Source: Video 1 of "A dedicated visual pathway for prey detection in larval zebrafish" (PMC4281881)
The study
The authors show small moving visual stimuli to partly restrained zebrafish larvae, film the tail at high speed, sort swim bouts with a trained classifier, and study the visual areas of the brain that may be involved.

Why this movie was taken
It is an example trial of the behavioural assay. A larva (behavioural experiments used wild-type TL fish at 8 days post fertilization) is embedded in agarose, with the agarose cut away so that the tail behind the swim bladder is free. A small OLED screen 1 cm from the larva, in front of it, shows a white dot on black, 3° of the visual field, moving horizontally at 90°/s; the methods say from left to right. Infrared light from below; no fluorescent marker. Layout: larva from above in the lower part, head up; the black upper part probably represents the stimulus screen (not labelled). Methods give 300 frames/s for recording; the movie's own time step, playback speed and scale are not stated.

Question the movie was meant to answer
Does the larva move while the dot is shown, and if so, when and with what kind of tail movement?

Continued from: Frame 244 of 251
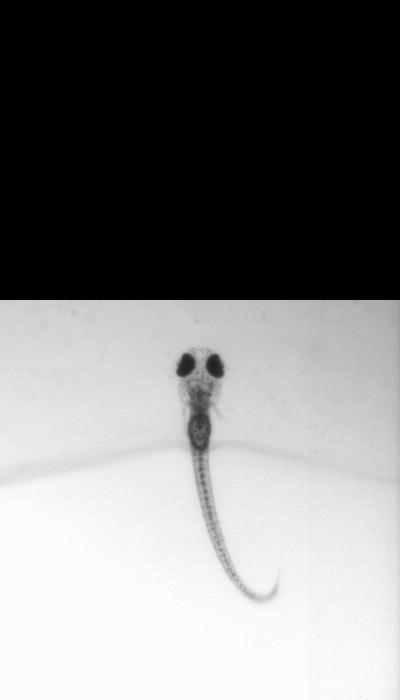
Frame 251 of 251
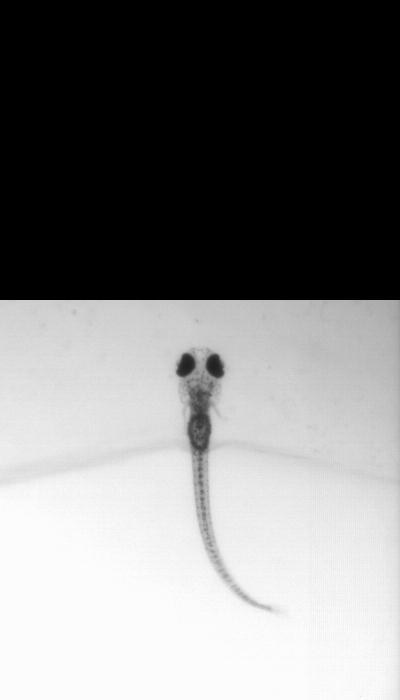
The larva starts yet another rightward beat, but a clearly weaker one, so the bout is fading yet still running when the movie ends. The old hook shrinks into the tip as the tail ahead straightens obliquely and the front leans right, confirming the possible new burst in my last note. The front then swings back without crossing left, while curvature moves into the middle and rear and the tip unrolls to trail behind. The front leans only about 9°, against 18° in the beat before, and the rear swings to about 36° instead of 59°. Right motor neurons are probably firing front to rear again but recruiting less muscle, with water drag bending the thin fin.

This took about 23 ms, and beats still recur about every 37 ms. Swimming now outlasts the dot by about 0.13 s. The decline set in roughly 0.1 s after the dot left, which fits drive running out after the visual lag, though a bout of fixed length is equally possible.

Overall, the larva began moving while the dot was visible, with J-turn-like bends first left, then right after the dot crossed. The eyes end about 12° more converged than at rest, so a hunting response is likely, although one trial cannot prove it.

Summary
The larva's retina probably signals the moving dot mainly to the opposite tectum and pretectum. In other zebrafish work, these areas drive hindbrain reticulospinal neurons, and spinal circuits then contract trunk muscle in head-to-tail sequence. The movie shows only the motor output of tail and eyes.

The tail rests straight until frame 36. It starts to bend left, toward the dot, at frame 37, about 0.10 s after the dot appears, and the eyes begin to converge with it. Tip-biased hooks recur on the left about every 40 ms, then fade, and the tail is almost still near frame 118, just after the dot crosses the midline (frame 106). The tip swings right from about frame 124, then the tail beats only rightward at about 30 Hz with growing bends, slowing to about 27 Hz. The dot leaves after frame 211; bends are deepest at frame 229 and weaken from about frame 239, but the bout is still running at frame 251, about 0.13 s after the dot has gone.

Times use 3.3 ms per frame: the dot's path fits 90°/s on a flat screen refreshed at 60 Hz and filmed at 300 frames/s. Muscle activity is inferred from tail shape.

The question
Yes, the larva moves while the dot is shown. It starts at frame 37 with the dot about 21° to its left, and beats rightward once the dot is on its right. The bends are one-sided and repeated. The early ones are tip-biased and J-turn-like; later ones, such as frame 229, recruit more of the tail, like a 30 Hz beat with a steady turning bias added, as described for prey-directed swims (PMC3650304). The C-start reading remains weak. The eyes converge by about 12° in total, which supports a hunting response.

The movie clearly answers whether and when the larva moves. It only partly answers the cause: one trial without a dot-free control cannot exclude a spontaneous bout, and the bout's end is not seen.

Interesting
1. The bends switch from left to right after the dot crosses the midline (frames 118–142), after a near-pause. The reversal starts only about 60 ms after the crossing, faster than the 0.10 s before the first movement. The larva may anticipate the dot's path, respond as it nears the midline, or run a pre-programmed counter-turn. I am moderately confident that the dot matters. Reversing or stopping the dot mid-sweep, over many trials, would test this.

2. Rightward beating outlasts the dot, then weakens about 0.1 s after it has gone. Persistence is certain, but its cause is not: delayed visual drive would suffice, while self-sustaining hindbrain or spinal activity, or missing feedback because the fixed larva cannot turn, could add to it. Varying dot duration, using closed-loop feedback and imaging reticulospinal calcium would separate these.

3. The eyes converge in two steps. The right eye turns about 5° noseward as the tail first bends left toward the dot; the left eye, after a partial turn, adds most of its 7° once the dot and the tail go right. Hunting larvae show a similar pattern, with the eye opposite the prey leading on the first swim and both converged by the second (PMC3650304). I am confident of the movement but less so of its full size, because agarose may restrain the eyes. Freeing the eyes and tracking them with the tail over many trials would test whether each step is tied to a bout.

